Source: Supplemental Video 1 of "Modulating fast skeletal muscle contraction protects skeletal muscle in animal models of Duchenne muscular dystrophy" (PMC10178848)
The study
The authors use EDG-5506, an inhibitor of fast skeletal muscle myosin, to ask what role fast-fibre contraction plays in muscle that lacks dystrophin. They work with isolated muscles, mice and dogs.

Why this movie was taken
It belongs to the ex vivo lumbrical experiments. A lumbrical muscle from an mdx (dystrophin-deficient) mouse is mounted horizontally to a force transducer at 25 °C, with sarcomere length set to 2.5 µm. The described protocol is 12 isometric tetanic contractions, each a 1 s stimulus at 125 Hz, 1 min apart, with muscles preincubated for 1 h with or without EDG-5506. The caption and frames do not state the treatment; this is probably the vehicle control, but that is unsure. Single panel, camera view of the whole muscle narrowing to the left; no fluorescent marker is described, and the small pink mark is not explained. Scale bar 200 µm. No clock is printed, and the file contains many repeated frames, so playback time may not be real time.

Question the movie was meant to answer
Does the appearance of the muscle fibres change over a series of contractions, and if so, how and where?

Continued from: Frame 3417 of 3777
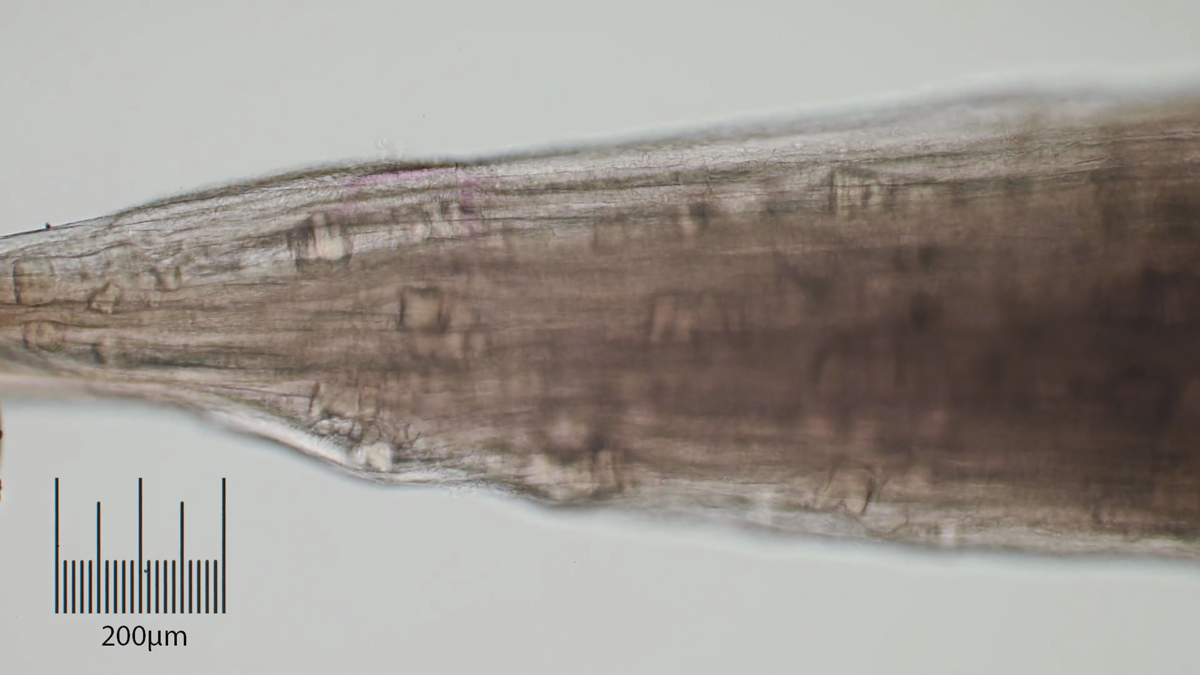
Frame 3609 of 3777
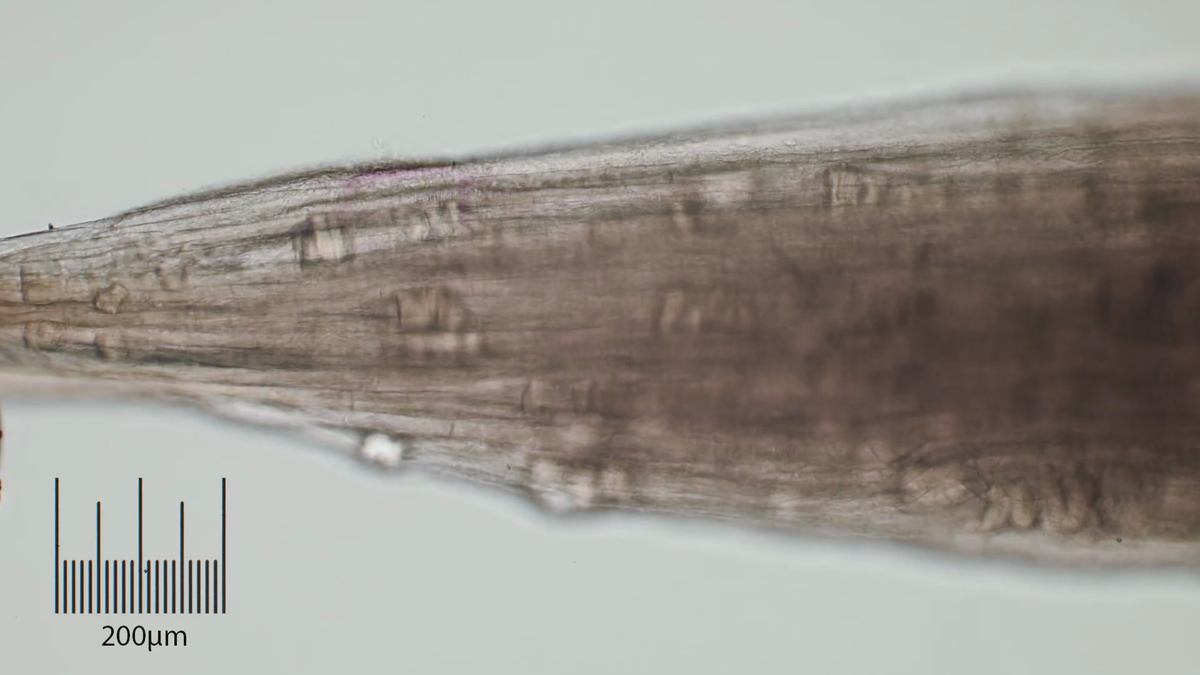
A lower-side fibre or small bundle keeps retracting into the belly, which strengthens the view that it is a stump torn from its tendon side. Its folded, square-ended segment jumps roughly 85 µm early, creeps a similar distance, then makes a smaller final step, totalling nearly 200 µm. The deep rounded dark patch stays put and the lower surface moves bellyward only slightly, at the end, so rolling cannot explain the travel. Because a similar segment can be followed through the creep, the earlier focus-only explanation for its jump now looks weaker.

The stump packs into several thick transverse folds, the lower belly widens by about 30 µm, and neighbouring fibres arch around the pile. Hypercontraction driven by calcium entry would do this; elastic recoil buckling a slack stump is the alternative.

With the first jump, the lower bulge's crumpled tissue smooths, leaving one pale body protruding. Stretching could unfold it, but rolling could also hide the folds. The upper blocks and mid-belly gap barely change, and many fibres remain continuous.

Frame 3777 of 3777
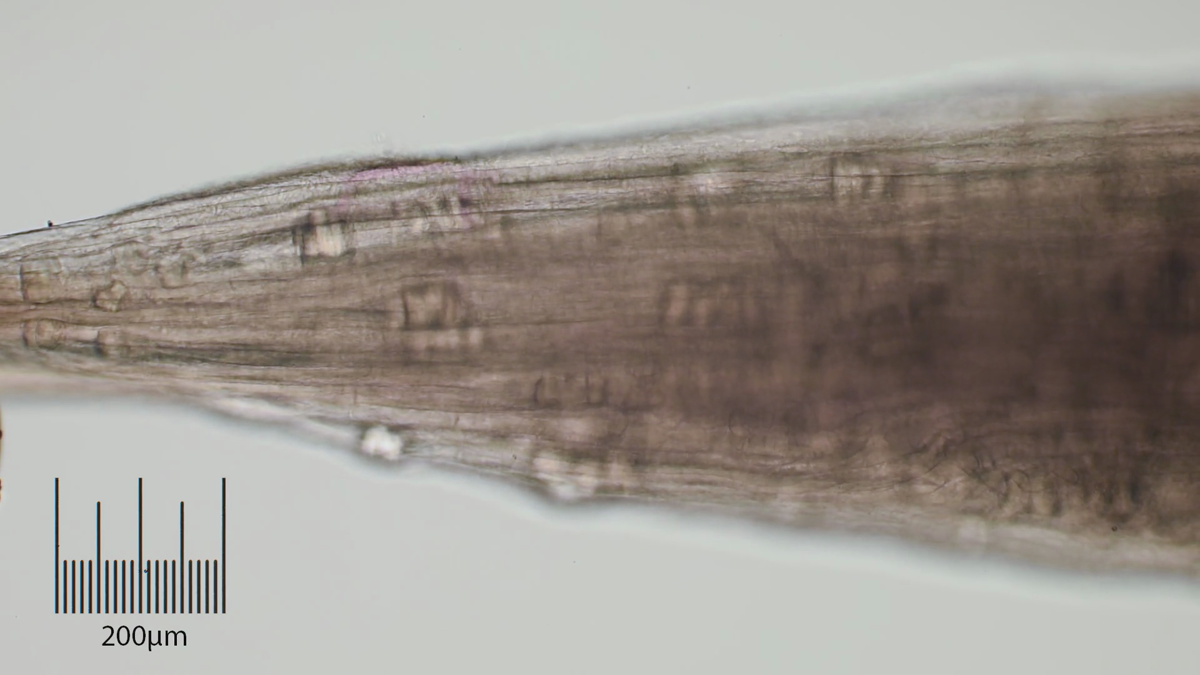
No further contraction occurs in this interval, and the lower-side stump keeps packing slowly into the belly on its own. Its thick, pale folds can be followed throughout: they creep only about 15–20 µm bellyward over roughly 100 frames and then stop. Meanwhile a row of finer, darker folds develops gradually beyond them and extends the pile about 40 µm farther into the belly. The folds could be tightly packed hypercontracted sarcomeres or finely buckled sarcolemma, though focus also affects how sharp and dark they look. Slow movement without a stimulus fits calcium-driven contracture or viscoelastic settling better than tetanic force.

Elsewhere the tissue has nearly settled. Upper blocks, mid-belly segments and tendon bodies move 10 µm or less, while cross-cutting edges in the lower middle sharpen and persist.

By the end, straight fibres have become patchily folded and mechanically uncoupled, first on the upper side, then below and deeper, with no repair visible. Many fibres remain continuous. This fits injury by contraction without dystrophin, but the unstated treatment prevents attributing it to fast myosin.

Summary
In this mdx lumbrical, myosin pulls on actin against held ends, without dystrophin to share force sideways through the sarcolemma. Twenty brief contractions are visible, about 180 frames apart from frame 183 to 3599. That is more than the 12 described; if the 1-min spacing applies, 180 frames are one minute.

The first three contractions leave straight fibres and only small displacements. After the fourth (722) relaxation slows. With the fifth (904), a fibre near the tendon crumples and its end condenses into a compact body. After the sixth (1086), upper tissue slides about 135 µm at rest and its surface crinkles. Broken ends then retract: one runs about 430 µm toward the tendon between contractions (1632–1793), another train of folds about 280 µm (1821–1870). The lower side is involved from about 1930, the deeper mid-belly from 3081–3249, and a probable lower-side stump folds into the belly from 3396 to 3777.

Some upper-side displacement and crumpling reverses around 2713, so not all of it was permanent shortening. Calcium entry and hypercontraction are likely: sarcolemmal damage causes both in toxin-injured muscle (PMC11096208). Neither is measured here.

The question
Yes. Fibre appearance clearly changes over the series. Fibres are mostly straight through four contractions (frames 1–889); by 1809, 2889 and 3777 blocks, transverse folds and cross-cutting edges interrupt them. The changes are patchy: first near the tendon and in the upper belly (904–1809), then along the lower side (1930–2400), then in deeper mid-belly tissue (3081–3417). Many neighbouring fibres still look continuous at 3777, and the deep belly is too dark to judge.

Several structures can be followed as they form and move, so focus or rolling alone cannot explain them. Two companion movies show lumbricals moving to the same contraction rhythm with their fibre pattern intact, so these contractions do not damage every muscle. Without each muscle's genotype and treatment, this comparison cannot show whether fast myosin causes the changes.

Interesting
1. The largest retractions happen between stimuli: slowing creeps (1086–1205, 2171–2276, 3081–3235) and sudden spurts (1681–1793, 3396). Contraction seems to start the failure, but tetanic force does not drive the travel. I am sure of the timing, unsure of the cause. Calcium imaging, with external calcium removed or a myosin inhibitor added after the first jump, would separate calcium-driven contracture from elastic recoil.

2. Upper fibres are drawn back toward the belly by 2713, and crumpled tissue near the tendon lengthens. Damaged fibres may stay linked through surviving neighbours or matrix, so a visible clot need not mean complete separation. Confidence is moderate. Staining sarcolemma, laminin and actin after fixation would show what still bridges the gaps.

3. Compact bodies near the tendon arise in two ways: some condense in place after a contraction (904–946, 1814–1828), and one slides in along the upper fibres (1765–1793). Force concentration near the tendon, or fibre type, could decide which fibres fail. Confidence is moderate for the origins and low for the reason. Three-dimensional imaging with a membrane-impermeant dye, then myosin isoform staining, would test it.

